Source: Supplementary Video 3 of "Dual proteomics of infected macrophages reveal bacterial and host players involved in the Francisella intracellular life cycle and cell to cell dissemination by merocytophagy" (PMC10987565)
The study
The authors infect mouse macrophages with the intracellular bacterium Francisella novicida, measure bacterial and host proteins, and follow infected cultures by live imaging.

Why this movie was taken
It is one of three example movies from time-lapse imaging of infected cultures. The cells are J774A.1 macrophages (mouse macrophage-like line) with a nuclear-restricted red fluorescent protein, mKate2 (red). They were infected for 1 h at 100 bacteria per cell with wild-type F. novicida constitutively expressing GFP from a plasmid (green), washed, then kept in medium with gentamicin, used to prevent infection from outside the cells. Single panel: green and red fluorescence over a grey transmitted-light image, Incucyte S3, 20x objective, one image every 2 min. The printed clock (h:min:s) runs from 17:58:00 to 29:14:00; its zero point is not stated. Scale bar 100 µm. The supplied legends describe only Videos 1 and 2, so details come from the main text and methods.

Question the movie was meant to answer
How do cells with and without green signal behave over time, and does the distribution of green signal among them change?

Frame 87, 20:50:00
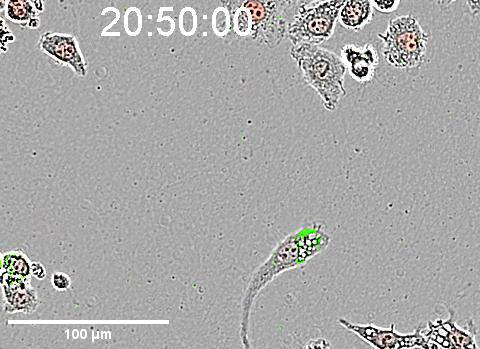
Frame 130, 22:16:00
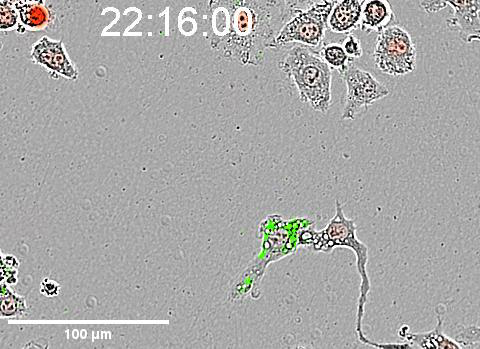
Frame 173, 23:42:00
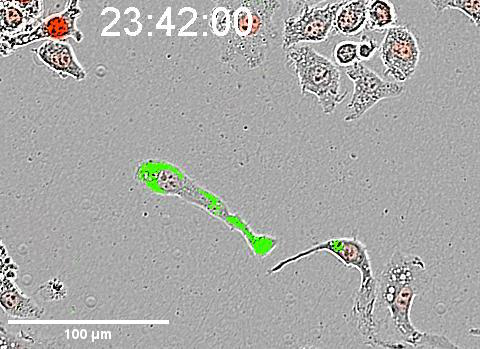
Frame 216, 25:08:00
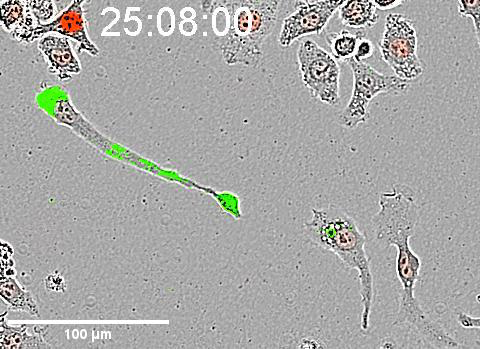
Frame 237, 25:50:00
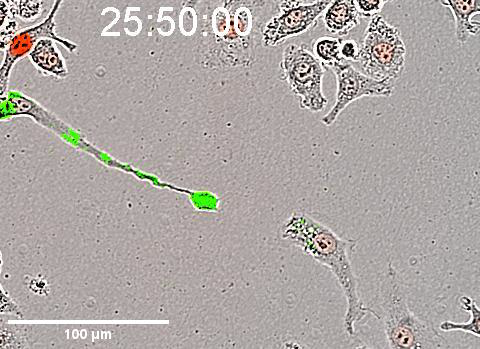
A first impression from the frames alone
A GFP-negative macrophage surrounds and severs a bacteria-filled tail bulb while the donor is alive and migrating. Frames: at 22:28-22:36 the neighbour grips the neck of a GFP-filled protrusion, which the donor withdraws. From 23:06 the neighbour wraps the tail bulb. The bulb lies inside its end by 23:22 while a thread still joins it to the donor. The thread parts by 23:36, the donor crawls off with an intact nucleus, and a compact GFP patch stays beside the recipient's nucleus. No particle cloud appears. Knowledge: contact-dependent transfer of Francisella between live J774A.1 cells by trogocytosis has been reported. Inference: the order (surrounded, tethered, severed, retained) is stronger evidence than GFP gain alone. It shows that a large bolus, not a few bacteria, can pass without host lysis and out of reach of gentamicin.

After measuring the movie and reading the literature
Macrophage bites bacteria-filled piece off living neighbour
In one recorded event, a macrophage wraps the bacteria-filled tip of a living infected neighbour, keeps it as the two cells part, and nearly two hours later most of the green bacterial signal in that cell begins to fade.

What is missing first: no membrane label, no depth and no plating, so internalisation, the vacuole and bacterial survival are untested here.

The event is real, once. A green-filled macrophage and a neighbour with no visible green meet repeatedly for about an hour and a half. In frames 133-138 the neighbour's arm lies across the neck of a green-tipped protrusion, which the donor withdraws. From frame 155 the arm spreads around the donor's tail bulb; by 163-166 the bulb lies within the recipient's outline, tied to the donor by a thread; by frame 170 the cells are apart and a compact patch about 6 um across sits beside the recipient's nucleus. Free specks do not rise: 0-4 per frame, against 12-13 in a visible burst. The donor stays motile for more than four hours. This full order was seen in 1 of 3 neighbours that touched the donor, and in neither of the other two movies. A weaker feature, green in a neighbour before the donor lyses, appears in both.

The best explanation is merocytophagy, partial eating of a live cell. Who parts the thread is open, since the donor was crawling away.

It is not new. Fig. 4B right of the source paper appears to show this very moment, and text and legend call it 'kiss and run' after repeated contacts. Fig. 5 and Fig. S1 do not address the step order. Electron microscopy from 2019 already shows recipients engulfing protrusions still continuous with the donor, with several bacteria in one vacuole. Live transfer with both cells motile dates from 2016.

What the first reader did not follow is the outcome. The patch is steady until about frame 226 (25:28), then breaks up among vacuoles; summed green falls from about 14,300 to about 1,300 by frames 252-266, and rises to about 2,700 later. The donor stays within about 20% of its starting level and recipient focus is steady. Measurements against a digestion reading: low-cut area grows during break-up, as dispersal would give; a brief global dimming overlaps the start of the fall; a late partial rise; and the Video 2 recipient brightens, 157 to 372 px before its donor bursts. So fading is 1 of 2 separated recipients. Digestion, acid quenching and dispersal all remain. Following many recipients with an acid-stable reporter and plating sorted recipients would decide.

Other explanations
1. The bulb lies on or under the recipient (about 0.07). For: 2D image. Against: the patch follows the nucleus for more than 50 frames and breaks up among the recipient's vacuoles.
2. The thread is torn by the donor's own retraction while the neighbour holds on (about 0.4 as the parting force; compatible with merocytophagy). For: the donor moves away as threads thin. Against: the arm wraps the bulb before parting.
3. Uptake of free bacteria after lysis (below 0.02). Against: no speck rise; the patch arrives as one body.
4. Fusion or an open tunnel (below 0.05). Against: one compact patch, no later exchange.
5. For the later fade: dispersal below the display cut (about 0.35). For: area at a low cut grows from 236 to 355 px while the bolus breaks up. Against as sole cause: summed green then falls about 90%. A brief global dimming (red tint, donor about 0.8, about frames 227-251) contributes to the start of the fall, but the donor recovers by 252-266 and the recipient does not.

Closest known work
PMC6499538 (eLife 2019; passages opened): nearest. Recipient macrophages engulf a donor protrusion still continuous with the donor; several bacteria enter one double-membrane LAMP-1 vacuole; donor survives. Same mechanism. Differs: fixed TEM of BMDMs; no live parting sequence in what I read. It also describes the pathway as degradative for trapped bacteria, which would fit a fade.
PMC4786427 (eLife 2016; passages opened): live J774A.1 imaging of GFP Francisella LVS transfer on contact, both cells motile after, most transferred bacteria viable. Differs: 5-min images; no severed bulb or fade in the passages read. Its viability result speaks against reading the fade as the usual outcome.
PMC12043706 (2025; passages opened): merocytophagy depends on Syk, one of the first reader's proposed tests.
PMC3022012 (search opening only): trogocytosis of B-cell uropods.
Left as new: the live 2-min order of one event, and the later fade in that one recipient.

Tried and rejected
Free-bacteria uptake: rejected by speck count with a positive control at frames 43-44. Repeated frames: none. Gross focus loss: rejected by nuclear texture. Threshold as sole cause of the fade: the threshold-free sum falls too, though the display cut cannot be undone. My first draft said Video 1 shows no transfer; closer viewing shows specks in a neighbour before lysis, so that was withdrawn. Recipient green before separation could not be counted automatically (cells touch; tracker drifted at frames 108-112), so 'GFP-negative' before transfer rests on visual reading. Second-neighbour counts include donor green near the nucleus and cannot give its fate.

